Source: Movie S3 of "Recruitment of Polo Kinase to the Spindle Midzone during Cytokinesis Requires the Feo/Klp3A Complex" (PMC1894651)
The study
The authors film GFP-tagged Polo kinase in cultured Drosophila S2 cells (DMEL strain) during cell division, and use RNA interference to remove proteins associated with microtubules, including kinesins, to test what Polo's localization depends on.

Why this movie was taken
Earlier work, based on fixed preparations, described Polo and the kinesin Pavarotti (Pav) as depending on each other for localization on the central spindle. Here cells stably expressing Polo::GFP were treated for 48 hours with double-stranded RNA against Pav, then filmed live from prometaphase. The single greyscale channel is Polo::GFP; DNA and microtubules are not separately labelled. Each frame is a maximum intensity projection of 10 spinning disk confocal sections 1 µm apart, taken with a 100x lens at 25°C. Frames are 30 s apart; 60 frames cover about 30 min. Single panel, with no printed clock or scale bar. Parts of neighbouring cells are also in view.

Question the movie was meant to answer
Where is Polo::GFP as a Pav-depleted cell goes through division, how does this change with time, and what happens to the shape of the cell?

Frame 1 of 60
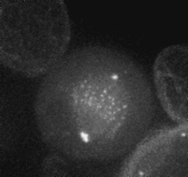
This Drosophila S2 cell is preparing to divide, and Polo kinase, tagged with GFP, reports where one of its main mitotic regulators is docked. Polo binds partner proteins that are often already phosphorylated, so it changes address as mitosis proceeds. It helps centrosomes mature and kinetochores attach to microtubules. After anaphase it normally moves to the central spindle, the antiparallel microtubule bundles between the separating chromosomes, where it promotes cytokinesis. Pav, the kinesin-6 of the centralspindlin complex, helps build those bundles and activate RhoA at the equator, which drives the contractile ring. With Pav depleted, the test is whether Polo still reaches the midzone and whether the cell can furrow.

The cell now appears to be in late prometaphase or metaphase, with its spindle already bipolar: Polo is concentrated at two well-separated centrosomes, one larger and brighter than the other, perhaps because it holds more pericentriolar material. Between them, dozens of Polo puncta, most likely kinetochores, form a broad, loose band across the middle of the spindle. A control S2 cell filmed the same way holds its metaphase kinetochores about as loosely, so most chromosomes have probably congressed. A diffuse pool of Polo fills the spindle region, with a weaker one in the cytoplasm. The cell is round, with no furrow; Pav loss has no obvious effect yet, as expected before anaphase.

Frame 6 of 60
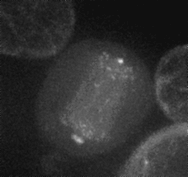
The cell has entered anaphase: the sister chromatids have come apart and are being pulled to opposite poles. About a minute into the interval, the Polo-marked kinetochores begin to split into two groups, and they now lie close to their centrosomes, with a stray punctum or two between. This implies that APC/C has triggered securin and cyclin B destruction and separase has cut cohesin.

The spindle also lengthens, its centrosomes moving apart by roughly a third (anaphase B), so Pav depletion has not blocked either movement. Polo dims at the kinetochores and falls by about half at the larger centrosome, which has become bar-shaped, probably as falling Cdk1 activity removes its docking sites; the smaller centrosome keeps its Polo, so the loss is not uniform. Diffuse Polo fills the space between the chromatid sets but forms no clear midzone band; this is still early. The cell lengthens slightly along the spindle, without a furrow.

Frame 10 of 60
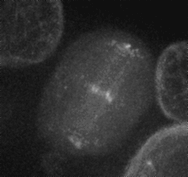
Polo moves onto the central spindle although Pav has been depleted, so its arrival there does not seem to need normal Pav levels; residual Pav after RNAi can't be excluded from this channel. Over two minutes, the diffuse Polo between the chromatid sets first shows faint streaks, then gathers into a broad, weak equatorial zone, and finally sharpens into a narrow band with two brighter clusters. Polo is therefore probably docking on antiparallel microtubule overlaps as they bundle and shorten. A likely dock is Feo, the fly PRC1, which together with the kinesin-4 Klp3A is required for Polo's recruitment to the midzone (PMC6398982).

Anaphase B continues, with the centrosomes moving apart by nearly another quarter and the chromatids packing against them. Polo keeps dimming at the larger centrosome, which now holds no more than its partner; this fits redistribution as well as loss of docking sites. The cell elongates with its spindle, but its equator has not indented. A control cell filmed the same way is already clearly furrowed about three minutes after its kinetochores separate, so the smooth equator is an early sign that furrowing is delayed or failing.

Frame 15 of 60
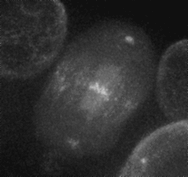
Polo spreads from the central spindle toward the cell's equatorial edges, still without a furrow. The midzone band stays narrow but becomes more continuous, merging its two clusters. From about a minute in, new puncta gather beside the equatorial cortex, more strongly on one side, with a faint row linking them to the band. A control cell makes a similar row, so this is probably part of normal division: in S2 cells Polo rides on the plus ends of equatorial astral microtubules and collects in overlaps that form near the cortex (PMC6398982). A direct cortical dock is also possible, and this projection cannot separate these. Diffuse Polo contracts into two lobes flanking the band, as in the control, probably marking the shortening bundles.

Polo vanishes from the kinetochores and remains only as compact centrosomal spots, as expected as mitotic phosphorylation is reversed. Anaphase B slows: the centrosomes separate by only about 8%.

About six minutes after anaphase onset, the cell is longer but not indented. A control cell starts to furrow between two and three minutes after onset and is deeply constricted by now, so the furrow is clearly overdue; weak centralspindlin-dependent RhoA activation is a plausible cause.

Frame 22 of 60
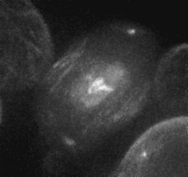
The Pav-depleted cell keeps Polo on its midzone, but the central spindle is losing its ordered geometry. Polo's narrow band brightens, then over the last minute and a half buckles into a wedge of splayed, thick segments, and the whole midzone with its lobes turns by roughly 25° from the line joining the poles. Polo therefore stays bound, but the antiparallel bundles are probably not held in register, plausibly because centralspindlin's crosslinking is weak. S2 cells lacking Pav's partner RacGAP behave alike: their early overlaps look normal but later become disorganised (PMC4838857).

Near the equatorial cortex, Polo's puncta give way to streaks that lengthen into fibres running roughly pole to pole, especially on one side. This favours docking on peripheral microtubules over direct cortical docking; Polo now lies along the bundles rather than only at their overlaps. The diffuse lobes also brighten and partly merge around the midzone. Such spreading along microtubules fits Map205, which binds Polo to them again once its Cdk1 phosphorylation is removed after anaphase (PMC11682627). The lobes lie between the chromatid sets and a control cell has them too, so a nuclear pool is unlikely.

The centrosomes separate by only another 7% or so. About nine minutes after anaphase onset, the equator remains broad and unfurrowed, making cytokinesis failure more likely.

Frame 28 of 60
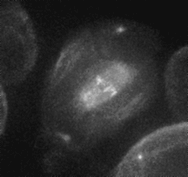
The central spindle is now losing the continuity of its Polo-marked overlap zone, about twelve minutes after anaphase onset. The wedge first realigns into a nearly straight band across the spindle, so the buckling was at least partly reversible. In the last minute, the band breaks into two dimmer clusters with a gap between them. Polo still binds the bundles, but the overlaps are probably not crosslinked into one stable array, as expected with little centralspindlin; a control cell still has a single compact midzone focus at this stage.

The diffuse Polo lobes merge into a brighter, sharper-edged oblong, with fine texture toward one end, that lengthens by about a tenth. Polo is most likely spreading along remaining spindle microtubules, although soluble Polo trapped among them is possible.

Anaphase B has stopped: the centrosomes no longer separate and draw about 5% closer while the oblong lengthens, and the oblong stays tilted by about 25° from their axis, suggesting weakened coupling. Peripheral Polo fibres persist on both sides, yet the equator stays broad and the cell looks rounder. Cytokinesis failure is now more likely than mere delay.

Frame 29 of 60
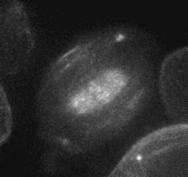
The central spindle shows no settled change in this single 30-second step. Its two Polo-marked midzone clusters lose their sharp, bright segments and look like blurred patches in a coarsely granular oblong, but neighbouring cells shift and one centrosome dims in the same step, so a focus change could account for much of this. Polo remains as concentrated in the oblong as before, so it has not clearly left the overlaps.

The oblong stays tilted from the line joining the centrosomes, which again do not separate, consistent with poles that are losing their hold on it. Peripheral Polo fibres persist on both sides, sharper along one cortex than the other. These microtubules remain beside an increasingly disordered midzone, but with Pav depleted they bring no furrow: the equator stays broad. Polo's presence at these sites is evidently not enough for ingression so far.

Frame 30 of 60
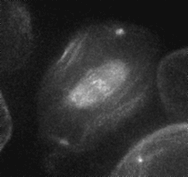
The central spindle still holds a Polo-marked core. In this 30-second step the two blurred midzone patches give way to one compact cluster of short, bright segments at the oblong's centre, with a fainter strand along one edge. Overlap bundles probably persist and shift, although focus may explain part of the change. Around them, Polo's coarse granules smooth into a more even haze, which fits either many fine microtubules below the resolution of this projection or a soluble pool among them.

Peripheral microtubules also remain well organised: several parallel Polo fibres sharpen near one flank, and longer ones show along the other. The centrosomes separate by about 5%, too little to show renewed anaphase B, and the oblong stays oblique to their axis. The cell's flanks look straighter, but the equator still has no clear furrow.

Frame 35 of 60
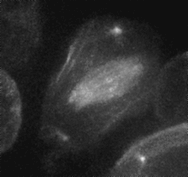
The central spindle remnant lengthens although the poles do not: over two and a half minutes the Polo-filled oblong grows by about an eighth, while the centrosomes end slightly closer. Fine Polo streaks run along it, clearest about two minutes in, so at least part of this Polo probably lies on microtubule bundles. The bundles may be sliding apart or growing without pulling the centrosomes. The compact midzone cluster repeatedly rearranges and ends as two weak spots, consistent with poorly crosslinked overlaps.

The brighter centrosome starts to regain Polo and put out short strands, while its bar-shaped partner does not, so the two poles leave mitosis out of step.

Polo-marked peripheral fibres consolidate along one flank and bow slightly inward, with a faint strand running toward the nearer centrosome, which suggests an astral origin. The cortex there flattens into a shallow concavity, and the opposite flank also flattens. About sixteen minutes after anaphase onset, this could be weak, late contractility or a general shape change, but it is not a convincing furrow.

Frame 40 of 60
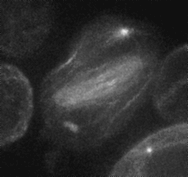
The Pav-depleted cell now indents locally at one flank, but the indentation is one-sided and only about 4-5% of the cell's width deep, not a furrow encircling the equator. The cortex flattened there before bends inward within about 1.5 minutes, then holds with little further ingression. Polo-marked peripheral microtubules bend with it and narrow to a sharp bundle at its deepest point. They may be delivering a weak contractile signal, perhaps through residual Pav, or simply following a general cortical deformation. The opposite flank keeps its fibres without a matching cleft.

The central spindle remnant lengthens by about a quarter and slims, while the centrosomes draw about 9% closer, reinforcing its uncoupling from the poles. Its midzone Polo passes from two compact spots to parallel streaks, then a short central cluster. This strengthens the case for bundled microtubules with unstable overlaps, although a diffuse pool remains around them. The brighter centrosome keeps gaining Polo, and fine strands fan from it, probably astral microtubules regrowing as the cell nears interphase; its dimmer partner lags. About 18 minutes after anaphase onset, the cell remains undivided.

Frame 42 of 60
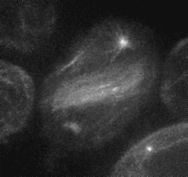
The Pav-depleted cell holds its one-sided indentation without deepening it: over one minute the cortex stays dipped by only about 4% of the cell's width, although the peripheral Polo-marked bundle beneath it goes from bent to nearly straight. Bundle and cortex are therefore not bending together, which weakens my suggestion that the bundle delivers a local contractile signal. On the opposite flank, the long Polo fibre breaks into faint fragments, probably as that bundle loses Polo or disassembles, though it may partly leave focus.

The brighter centrosome moves inward toward the spindle remnant while the other barely moves, bringing the pair about 9% closer. Polo-marked fibres now radiate from it in several directions, including one toward the remnant, so astral microtubules may be repositioning it, although tilt could shorten the projected distance. A control cell's poles also close in after anaphase B, so the approach need not come from Pav loss.

The remnant stops lengthening, broadens and turns further from the pole axis. Its central Polo cluster becomes a thin line with a bright spot, then a streak and a separate spot, so its overlaps remain unstable. About 19 minutes after anaphase onset, cytokinesis is still failing.

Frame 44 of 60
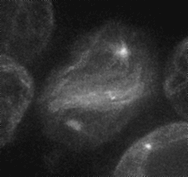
The central spindle remnant is coming apart into separate Polo-marked bundles, while the spindle poles collapse further toward it. Over one minute the remnant loses its smooth outline, splaying into lengthwise streaks that curve at the end nearer the brighter centrosome. This favours loosely crosslinked microtubules over a membrane-bounded Polo pool, though a soluble fraction may remain. Polo at the central overlaps merges into one bright streak, then becomes a small hooked cluster, so it still binds bundles that are not held in register.

The brighter centrosome keeps moving steadily inward, bringing the pair about 11% closer, and the remnant swings further from the pole axis. The centrosome's single thick aster strand shortens and gives way to a fan of finer ones, suggesting astral microtubules are reorganising, perhaps pulling or pushing it.

The peripheral bundle first lengthens and straightens, then loosens into wavy strands, with faint fibres reaching the remnant's end. The cortex over it dips slightly more, to about 5-6% of the cell's width, even as the bundle loosens, so the dip does not track the bundle. No furrow forms about 20 minutes after anaphase onset.

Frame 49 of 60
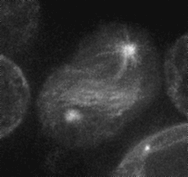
The Pav-depleted cell loses the Polo-marked focus of its central spindle while Polo builds up again at its dimmer centrosome. Over two and a half minutes, the hooked midzone cluster stretches into a streak along one bundle, fades and disperses, leaving many weak lengthwise streaks across a broader remnant whose end bends along the flank opposite the indentation. Microtubules probably persist there without a distinct common overlap zone, though some streaks may simply leave focus.

The dimmer centrosome gains about 60% more Polo and rounds up from a bar, while a neighbouring cell's centrosomal spot stays steady. Polo may be returning with pericentriolar material or along newly focused microtubules. The brighter centrosome's core holds steady, having regained its Polo earlier, but its aster becomes denser; it extends a thick strand toward the remnant that later curves. The poles pause in their approach.

The flank's peripheral bundle shortens and fades into faint fibres, yet the shallow bend stays on that side with no matching cleft, so about 22 minutes after anaphase onset the cell is still undivided.

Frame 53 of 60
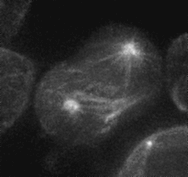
The Pav-depleted cell is reorganising its remaining microtubules into separate Polo-marked bundles instead of rebuilding a central spindle. Over two minutes the remnant first condenses into a narrow strand with brighter segments, then parts into several fibres that converge near the flank opposite the earlier bend. Its hazy envelope largely disappears, further weakening the enclosed-pool explanation.

At that flank, a Polo focus brightens within about a minute and extends into a rod along the cortex, joined to the converging fibres. It could mark local antiparallel overlaps that survive away from the old midzone, or simply dense bundling. The cortex there flattens into a slight concavity while the other flank keeps its shallow dip, but the waist is wide and barely narrows.

The dimmer centrosome brightens and moves toward the remnant, closing the poles by about 8%. The other's aster spreads while its thick strand straightens, thins and reaches the remnant, perhaps under tension. About 24 minutes after anaphase onset, the cell remains undivided.

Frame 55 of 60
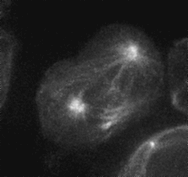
The Pav-depleted cell is shrinking its central spindle remnant to a cortical cluster while both centrosomes form larger asters. Within the first 30 seconds, the long Polo-marked fibres that reached toward the dimmer centrosome break up. By the end, only short, roughly parallel bundles remain near one flank, converging away from that centrosome, while the cortical rod shortens and thickens. Polo is probably retained on the most stable or densely bundled microtubules, though overlaps can't be identified here.

The formerly dimmer centrosome now matches its partner in Polo and sprouts short spikes, consistent with renewed microtubule nucleation as the cell heads toward interphase; a control cell's centrosomes regrow Polo-marked asters at a similar late stage. The partner's thick strand gives way to an oblique one that forks near the cell centre. This weakens my suggestion of a strand under tension tethering it to the remnant. The poles close only slightly.

The flank away from the cluster indents slightly more sharply, to about 8% of the cell's width, without a bright Polo bundle beneath it, while the cluster's flank straightens. About 25 minutes after anaphase onset, this is still not a cleavage furrow.

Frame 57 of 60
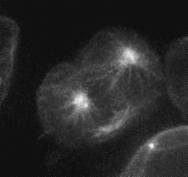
The Pav-depleted cell is gathering the last of its central spindle microtubules into one bundle beneath the cortex, while its centrosomes close in on each other. Over one minute the short parallel Polo-marked bundles draw together and merge into a continuous arc along the flank, and the bright spot among them spreads out. Lateral zippering would explain this better than a rebuilt overlap zone, since Polo now lies along the bundle without a distinct midpoint.

Both centrosomes move inward, bringing them about 13% closer at a fairly steady pace. The formerly dimmer one spreads fine fibres toward the distant cortex, possibly pushing it inward. Its partner's forked strand resolves into a shorter one within a finer fan, so the fork was transient.

The cortex rounds outward beside the arc, although Polo is enriched there, while the opposite flank keeps its shallow notch without deepening. About 26 minutes after anaphase onset, the two centrosomes still share one undivided cell.

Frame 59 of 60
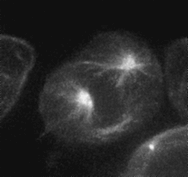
The Pav-depleted cell is rounding up as a single cell, about 27 minutes after anaphase onset: its one-sided notch becomes shallower over this minute, so that indentation never matured into a furrow. The centrosomes come about 14% closer, slightly faster in the second step, with no barrier between them. Failed cytokinesis would probably leave one binucleate cell, though nuclei aren't labelled.

The last central spindle bundle under the opposite flank thins and loses Polo, probably as its microtubules disassemble or Polo is released. In the final 30 seconds, the faint fibres running toward the relaxing notch from the centrosome that led the return of Polo give way to a long, bright bundle, probably zippered astral microtubules. Polo enrichment beside that cortex again brings no ingression.

The other centrosome flattens and grows a short tail along the edge of a widening Polo-poor area between the asters. Reforming nuclei may occupy that space and press on the asters: interphase neighbours also have a Polo-poor interior. Other organelles or microtubule clearance are also possible.

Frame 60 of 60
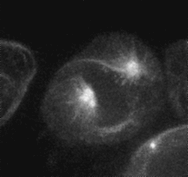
The Pav-depleted cell ends the movie undivided, nearly 28 minutes after anaphase onset, with its microtubules arranged around a large Polo-poor region. Over these 30 seconds the long astral bundle smooths into a curve along that region's edge, its bright spot gone. The flattened centrosome stretches along another edge, and the fading remnant arc borders the far side. This common rounded boundary favours a solid obstacle, perhaps reforming nuclei, over simple microtubule clearance, though without a DNA label that stays a guess.

The centrosomes close by about another 6%. The rounder one, which sends out the long bundle, loses its thick strand into the Polo-poor region, leaving short spikes, so that strand was short-lived; its partner's tail also blurs.

No furrow forms. In this cell, Polo reached the central spindle and peripheral microtubules despite Pav depletion, but the midzone did not hold together and the cortex never went beyond a shallow, one-sided indentation. Polo's presence at those sites was not enough for cytokinesis, though residual Pav can't be excluded.

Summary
Polo kinase docks on phosphorylated partners, so its location changes as Cdk1 activity falls. It starts at centrosomes and loosely aligned kinetochores (0 min). Anaphase begins at about 1-1.5 min, and Polo moves onto the central spindle, forming a narrow equatorial band by 4.5 min. Between 5 and 10.5 min it also appears near the equatorial cortex, then along peripheral microtubules. The poles nearly double their separation, so chromatid movement and spindle elongation survive Pav depletion. No furrow follows, whereas a control cell furrows within three minutes of anaphase onset.

The midzone does not hold its order. Its Polo band buckles and tilts by 10.5 min and breaks at about 13 min. Its central focus is lost by 24 min, probably because antiparallel overlaps lack centralspindlin crosslinking. The remnant lengthens and turns away from the pole axis, then gathers under one flank. One flank is indented from about 18.5 min, never by more than about 8% of the cell's width, and partly relaxes at the end. Polo returns to one centrosome from about 14 min and to the other from about 21 min; both grow asters and draw together. The cell ends undivided.

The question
The movie answers this clearly for this one cell. Polo::GFP moves from centrosomes and kinetochores (frame 1) to a midzone band (frames 10-26) and peripheral microtubules (frames 15-40), so its arrival there does not require normal Pav levels. Its midzone focus later breaks up and disperses (frames 27-49), and it re-accumulates at the centrosomes, first at one (frames 29-41), then at the other (frames 43-55). The cell elongates and indents at one flank but never forms a furrow (frames 40, 54, 60). In a control cell the band stays compact and ends in the narrow bridge between the daughters, so what Pav depletion changes here is how well the midzone holds together, not whether Polo arrives. Because the focus is not maintained, fixed cells caught late could look as if Polo had never arrived; that is my inference. The movie does not show how much Pav remains, so it only partly tests independence.

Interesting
1. Central spindle and poles uncouple. From about frame 20 to 41 the remnant grows by roughly three quarters while the poles stop and then close in, and it turns up to about 50° from their axis by frame 44. The closing itself is not special: a control cell's poles more than halve their distance in telophase. The unusual part is the long, tilted remnant. Overlaps may slide without a crosslinker to stop them. The uncoupling is fairly certain, the mechanism is not. Test with tubulin and EB1 in 3D, with and without Klp61F (kinesin-5) inhibition.

2. The centrosomes reverse their Polo asymmetry. The larger one at frame 1 has lost its lead by frame 8 and is a dim bar until about frame 43, while its partner roughly doubles its Polo between frames 28 and 41; they match by frame 53. They may shed and regain pericentriolar material at different rates. The reversal is clear, its cause unknown, and focus may add to it. Test with centriole and Cnn markers, and photobleaching.

3. A rounded, Polo-poor region lies between the asters at frame 60. It may be reforming nuclei, possibly brought together as the poles close; interphase neighbours also have Polo-poor interiors. I am moderately confident it is a solid obstacle, less so that it is nuclear. Test with labelled histone and a nuclear envelope marker.

